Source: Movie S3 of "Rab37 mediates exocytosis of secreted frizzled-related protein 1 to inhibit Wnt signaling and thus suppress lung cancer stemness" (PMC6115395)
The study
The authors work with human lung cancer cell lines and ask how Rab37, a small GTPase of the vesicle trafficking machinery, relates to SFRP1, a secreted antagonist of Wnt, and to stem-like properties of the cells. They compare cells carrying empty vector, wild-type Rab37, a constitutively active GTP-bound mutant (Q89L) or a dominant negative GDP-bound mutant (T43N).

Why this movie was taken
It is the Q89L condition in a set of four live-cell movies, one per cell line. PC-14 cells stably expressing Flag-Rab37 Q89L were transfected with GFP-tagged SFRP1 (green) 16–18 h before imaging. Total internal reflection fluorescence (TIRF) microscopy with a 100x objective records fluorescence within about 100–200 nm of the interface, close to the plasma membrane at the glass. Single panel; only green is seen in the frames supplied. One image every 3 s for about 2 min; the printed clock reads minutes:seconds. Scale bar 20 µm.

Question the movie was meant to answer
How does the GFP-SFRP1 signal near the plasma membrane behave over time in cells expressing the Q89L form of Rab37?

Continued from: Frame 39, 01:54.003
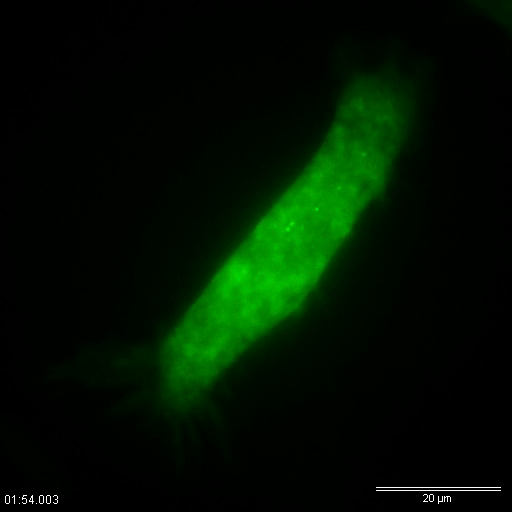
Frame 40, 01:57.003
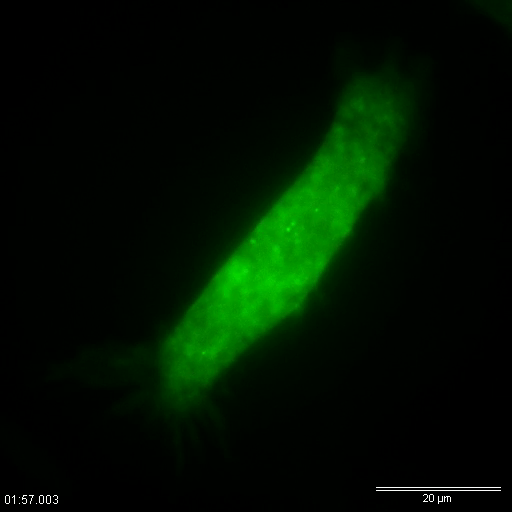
The cell shows compact SFRP1 puncta again ahead of both carriers that had vanished by 111–114 s, which weakens the case that those losses were fusions. One sharp punctum now sits at the mid-cell edge, about 1.6 µm beyond where the edge carrier was last clear at 111 s. Another lies near the process-bearing end, about 1.8 µm beyond its last position at 108 s. Both displacements carry on toward the process-bearing end, as the earlier runs did, so each is probably the same loaded vesicle that kept moving slightly deeper and then returned. Fresh carriers could have arrived instead, since the tracks have gaps.

The bright mid-cell pair holds position and stays sharp, still consistent with tethering, while a nearby carrier dims in place. Toward the opposite end, two carriers dim and shift: one about 0.9 µm back toward mid-cell, the other about 0.5 µm or less. Such short movements fit confinement or a change of motor, and their dimming probably reflects a small increase in depth. No spreading cloud appears, so after nearly two minutes this Q89L cell shows active SFRP1 traffic at its membrane, but not resolved secretion.

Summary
PC-14 cells make SFRP1 for export, and secretory carriers normally take such protein to the plasma membrane, guided by Rabs. Here GFP-SFRP1 filled a broad, mottled pool and a small set of compact puncta, probably vesicles near the basal membrane. One carrier, if it is the same throughout, ran about 16 µm along the cell margin from 6 to 54 s, in bursts of 0.3–0.7 µm/s with pauses. It waited at the mid-cell edge until 87 s, then moved back 4–5 µm by 111 s. A slow mid-cell carrier sped up by 66 s. By 93 s carriers from both ends had moved inward, but by 99 s one had reversed and the other stopped. Several mid-cell carriers stayed nearly still, as if tethered. Many dimmed and recovered in place (30–33, 48–51, 72–75 and 81–84 s), which fits movement in depth better than emptying. Puncta lost at 111–114 s were followed at 117 s by compact ones farther along the same paths. No spreading cloud of released SFRP1 was seen, and the broad pool showed no loss.

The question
The movie answers partly. In this Q89L cell, GFP-SFRP1 near the membrane is dynamic: puncta appear, disappear, brighten, dim, pause and travel, while a broad signal persists. Movement is best seen at 6–27, 36–48, 57–66 and 87–108 s, and exchange with the near-membrane layer at 72–84 and 111–117 s. Puncta neither steadily accumulate nor run out. Fusion is not shown: flares and losses are compatible with it, but several were followed by a punctum at the same site, and 3 s sampling could miss rapid release. One site toward the process-bearing end flickers at almost every image from 24 to 99 s, so single-interval changes should not be read as events. In the companion movies, the brightest puncta had a nearest match 0.5–2.2 µm away in the next image about 24% of the time here, against 13% with wild-type Rab37, 4% with empty vector and 2% with T43N. That fits greater mobility with active Rab37. With one cell each, and with cell shape, punctum density and image quality differing, and no visible Rab37 signal, it cannot show that active Rab37 is the cause.

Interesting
1. Carriers repeatedly occupy one mid-cell region, seen from 0 to 117 s. It could be a docking site, or simply lie above Golgi or recycling membranes. Recurrence is fairly certain, its cause is not. Faster TIRF with exocyst, Golgi and recycling-endosome markers would help, plus pH-sensitive SFRP1 to reveal fusion.

2. Carriers stop, restart and reverse, and often leave after lingering near the membrane. Their speeds are below the 1.2–1.7 µm/s runs of Rab6 secretory vesicles in HeLa cells (PMC7710357), perhaps because pauses within each 3 s interval are averaged in, or because actin carries some of them. Active Rab37 may support recruitment without committing vesicles to fuse, or some may be endocytic. I am moderately sure of the motion, unsure of the reason. Labelled Rab37 and microtubules, nocodazole, motor inhibition and an endocytic tracer would separate these.

3. One flank of the process-bearing end draws in by about 1.1–1.6 µm between 0 and 117 s, mostly after 30 s, while its tip hardly moves; the opposite end also recedes by up to about 1 µm. Thin processes remain at both ends, suggesting retraction fibres. They carry some signal, which could be surface SFRP1, since sFRP1 accumulates on heparan sulfate in Xenopus embryos (PMC9363125). Confidence is moderate for the shape change and low for its cause, as a height change could mimic it. Longer imaging with membrane and adhesion markers, and surface anti-GFP staining without permeabilisation, would test it.

